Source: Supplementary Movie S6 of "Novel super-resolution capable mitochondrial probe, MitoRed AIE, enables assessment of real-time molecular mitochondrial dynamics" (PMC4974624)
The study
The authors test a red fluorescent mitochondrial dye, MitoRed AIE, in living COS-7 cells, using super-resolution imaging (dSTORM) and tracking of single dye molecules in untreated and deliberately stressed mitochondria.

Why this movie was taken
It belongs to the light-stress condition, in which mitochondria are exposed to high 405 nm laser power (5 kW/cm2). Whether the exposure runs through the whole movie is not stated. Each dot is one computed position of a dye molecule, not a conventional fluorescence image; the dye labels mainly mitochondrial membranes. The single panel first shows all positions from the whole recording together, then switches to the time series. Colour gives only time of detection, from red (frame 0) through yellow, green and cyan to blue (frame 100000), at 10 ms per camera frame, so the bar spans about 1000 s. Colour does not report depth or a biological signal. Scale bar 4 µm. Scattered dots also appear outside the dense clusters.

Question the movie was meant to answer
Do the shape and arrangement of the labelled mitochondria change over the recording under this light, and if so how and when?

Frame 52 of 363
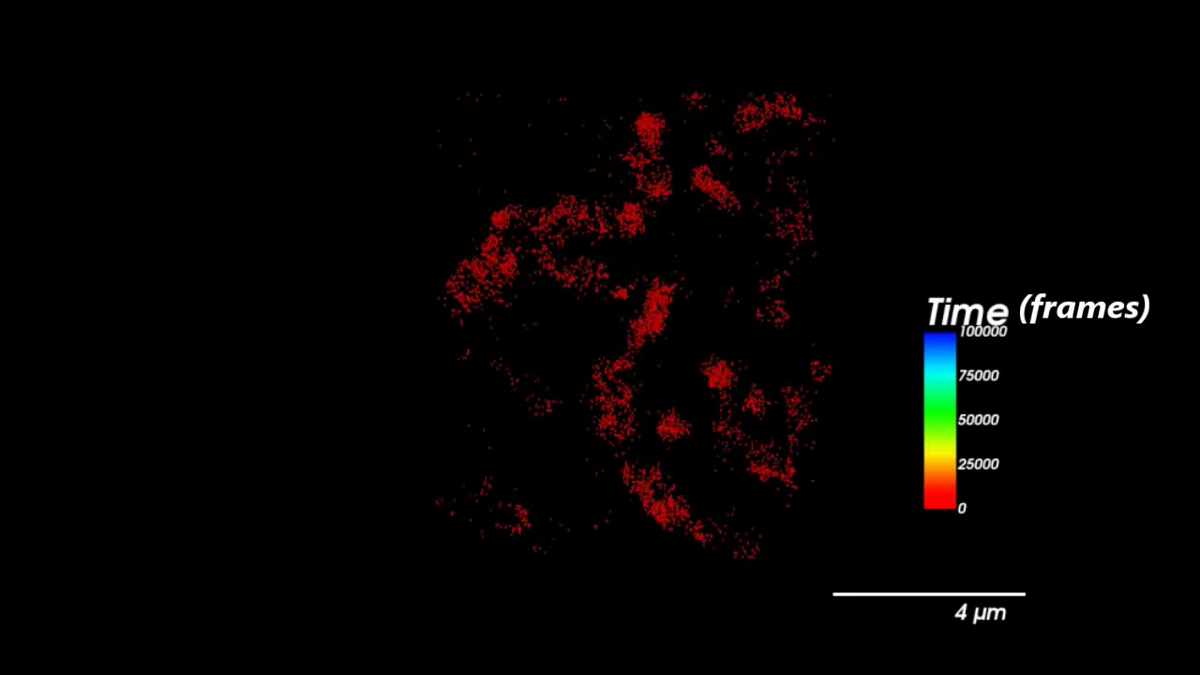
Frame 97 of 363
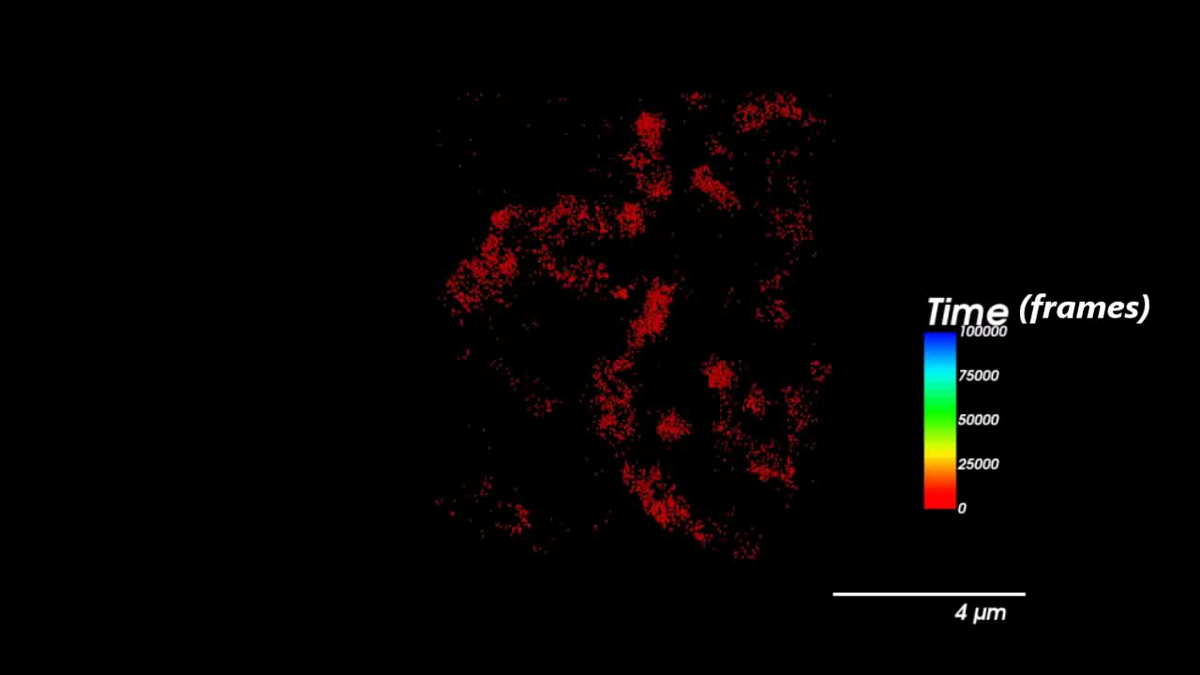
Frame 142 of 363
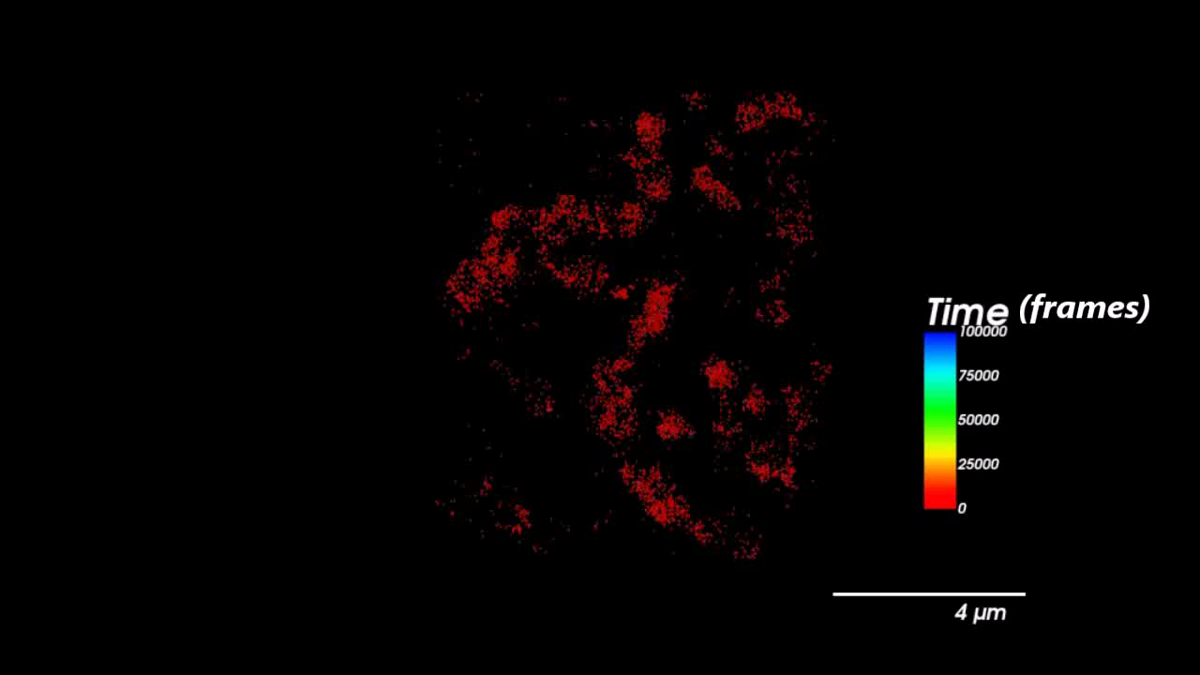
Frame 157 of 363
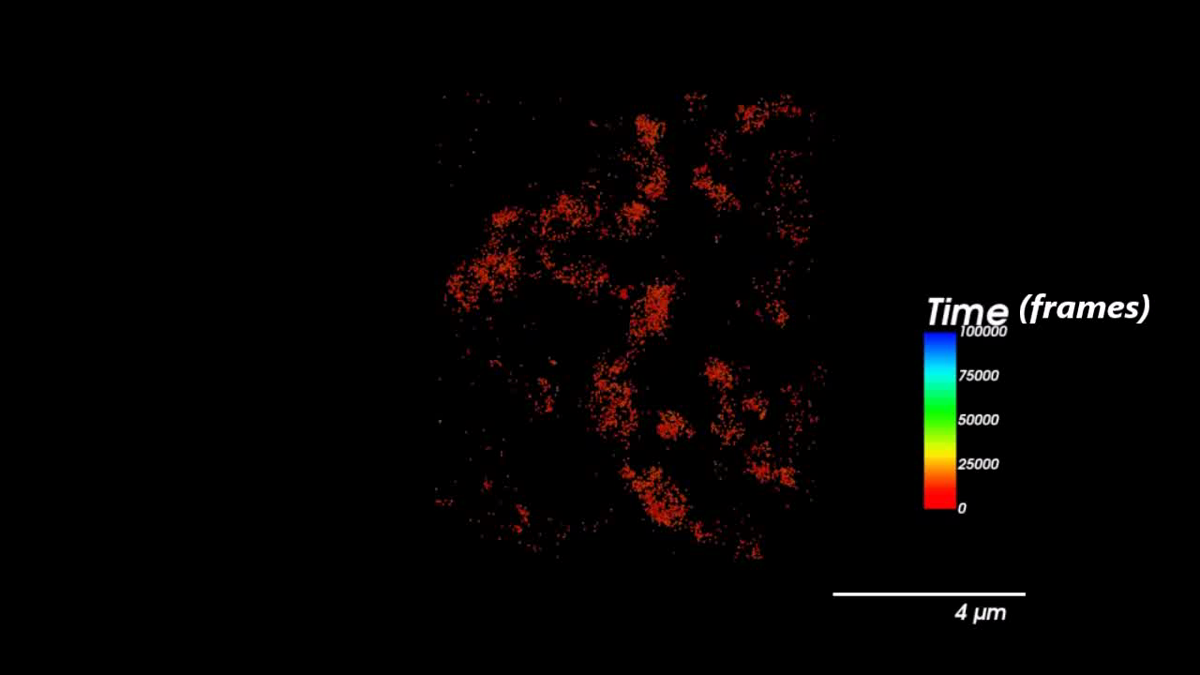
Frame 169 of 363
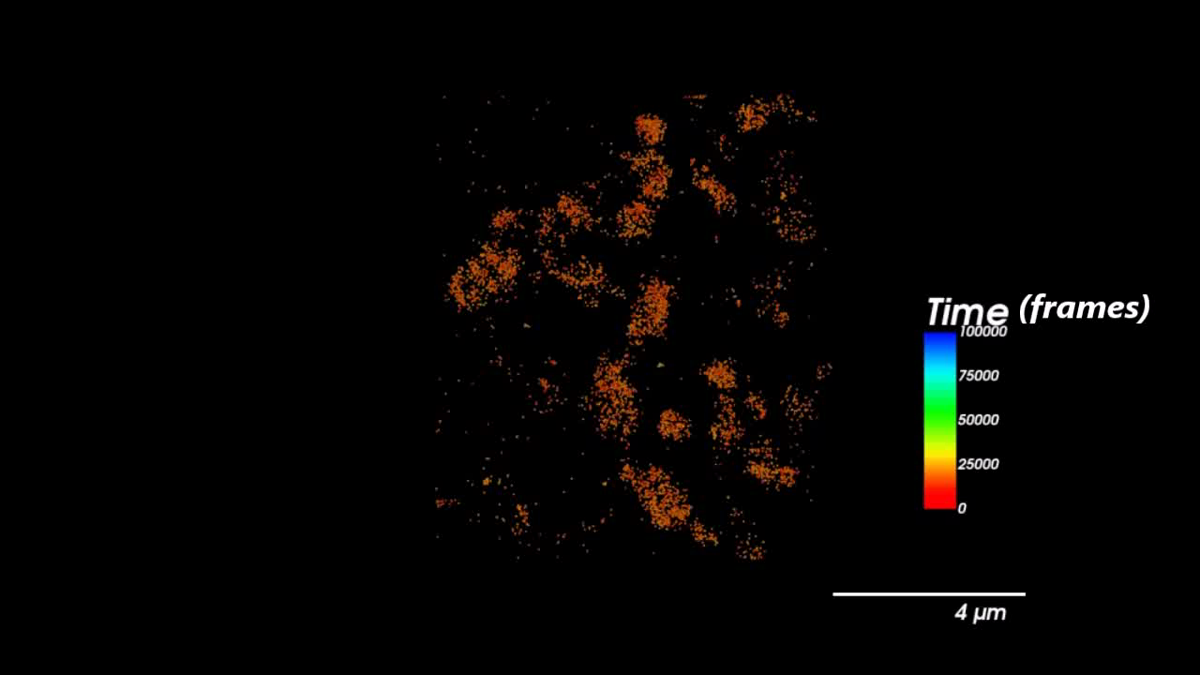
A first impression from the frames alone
Beads on a persistent thin thread: possible pearling instead of fission. Seen: the three bodies of the upper central chain sit at similar spacing, roughly 1 µm centre to centre against the scale bar. A thin trail between the central mitochondrion and its lower neighbour recurs for most of the recording, with a few aligned detections still visible around frames 319-337, while both bodies become rounder. Links fade and return. Established: membrane tubes under raised tension or weakened support can pearl into beads joined by narrow necks, without scission. Inference: this would explain rounding, reversible necks and little gain in projected area with one mechanical cause, and would make 'fragmentation' partly a shape instability.

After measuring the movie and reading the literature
Thin strand between two mitochondria rounding under light
In one pair of light-stressed mitochondria that changed from elongated to nearly round, a thin labelled strand was detected between them in all nine time windows checked, but the movie does not show a smooth tube breaking up into regular beads.

What cannot be shown comes first. Whether the two mitochondria are still continuous is untestable in this movie; a smooth tube turning into beads, or beads returning to a tube, was never seen; and the unstressed comparison for rounding is not clean.

The first reader saw beads on a thin thread and proposed pearling rather than division. The thread is real for one pair. Each displayed step repeats about three quarters of the previous dots, so persistence has to be judged on well-spaced windows. In 9 of 9 such windows the gap between the central mitochondrion and its lower neighbour held 6-18 dots, against 0-5 in flanks three times larger. The neck was about 16 times denser than its flanks, and none of six other gaps showed an excess. Of 87 neck dots after the first window, 48 were away from earlier positions and 39 were not.

Fading and return is not supported. The strand's share of all dots is compatible with constant, with at most a weak decline (p = 0.08), while total detections more than halve. A short break would be missed.

Both linked bodies went from elongated (2.4, 2.2) to near round (1.3, 1.1) with little net area gain. A third, 'lowest', rounded from 2.9 to 1.7; the other five of eight did not change consistently. 'Lowest' has no detected thread to its upper neighbour, so rounding does not need a shared beaded tube. That light is the cause is the paper's design, not something I showed: in the unstressed Movie S2, 10 of 14 objects also lost aspect ratio, in a tilted view with motion and splitting.

The upper chain tells against observed pearling. Its lobes, about 1 µm apart, exist from the first window, and spacing and waists stay much the same. The linked pair is about 2 µm apart and not joined to the chain. Pearling before recording remains possible.

The paper describes fragmentation and shows rounded, hollow UV-treated mitochondria without links, and a thin moving tubule elsewhere. Light-provoked constriction without separation is published in fibroblasts, pearling is reviewed, and body-plus-tubule shapes are known in COS-7. 

My reading is rounding with a surviving tether, about 50%, inferred from one pair in projection. Matrix photobleaching across the neck with separate inner and outer membrane markers would decide it.

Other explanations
1. Pearling, a tension-driven shape instability, about 20%. For: about 1 µm spacing in the upper chain, similar to the wavelength quoted in PMC13627768; neck plus rounding with little area gain; phototoxic pearling is known. Against: 0 uniform tubes seen to bead and 0 recoveries; upper-chain spacing and waists static from the first window; linked pair about 2 µm apart; periodicity and reversal, used to identify pearling, not shown. Pearling before recording is not excluded.
2. Completed separation with a remnant, or an unrelated thin mitochondrion across the gap, about 22%. For: projection; late counts 5-7; weak decline. Against: meets both bodies at their facing ends in 9 of 9 windows.
3. Sampling or display artefact, about 8%. Explains the apparent fading and part of the apparent persistence; does not explain the excess over flanks and 6 other gaps.

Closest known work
Nearest opened: PMC11853634: laser exposure with red mitochondrial dyes gives reversible pearl-necklace mitochondria in fission-depleted fibroblasts; not in the other cell types with Drp1 knockdown. Same: light plus dye, constriction without separation. Differs: reversible, fibroblasts, 561 nm; here COS-7, 405 nm, no reversal. 
PMC13627768 (opened): review of pearling, including continuity, about 1 µm wavelength and the warning that rounding alone is not proof; contains the first reader's general idea. 
PMC10998583 (opened): thin tubules from bulky bodies in COS-7 that disconnect or retract; same shape and cell line, pulling force rather than light-damage rounding. 
PMC3435176 (Shim et al. 2012): attempted, not available; from memory it describes thin tubular intermediates between mitochondria, unverified. 
Left as new: only one example of a thin strand outlasting rounding in light-stressed COS-7 mitochondria.

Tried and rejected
Fixed-radius body statistics took in neighbours; replaced by segmentation. First colour-to-time fit used a wrong bar column; redone, approximate at the ends. Dot counts merge inside dense bodies, so bead densities were not used. Watershed borders shift between windows in the upper chain, so its aspect ratios are weak. Wavelength against initial tube radius could not be tested: no uniform starting tube. The S2 shape control is confounded by perspective, motion and splitting, and came out unhelpful (10 of 14 fell). Later body distances were cut off in the a check output; printed centroids were used. Bleaching-recovery and marker tests cannot be run on this movie.

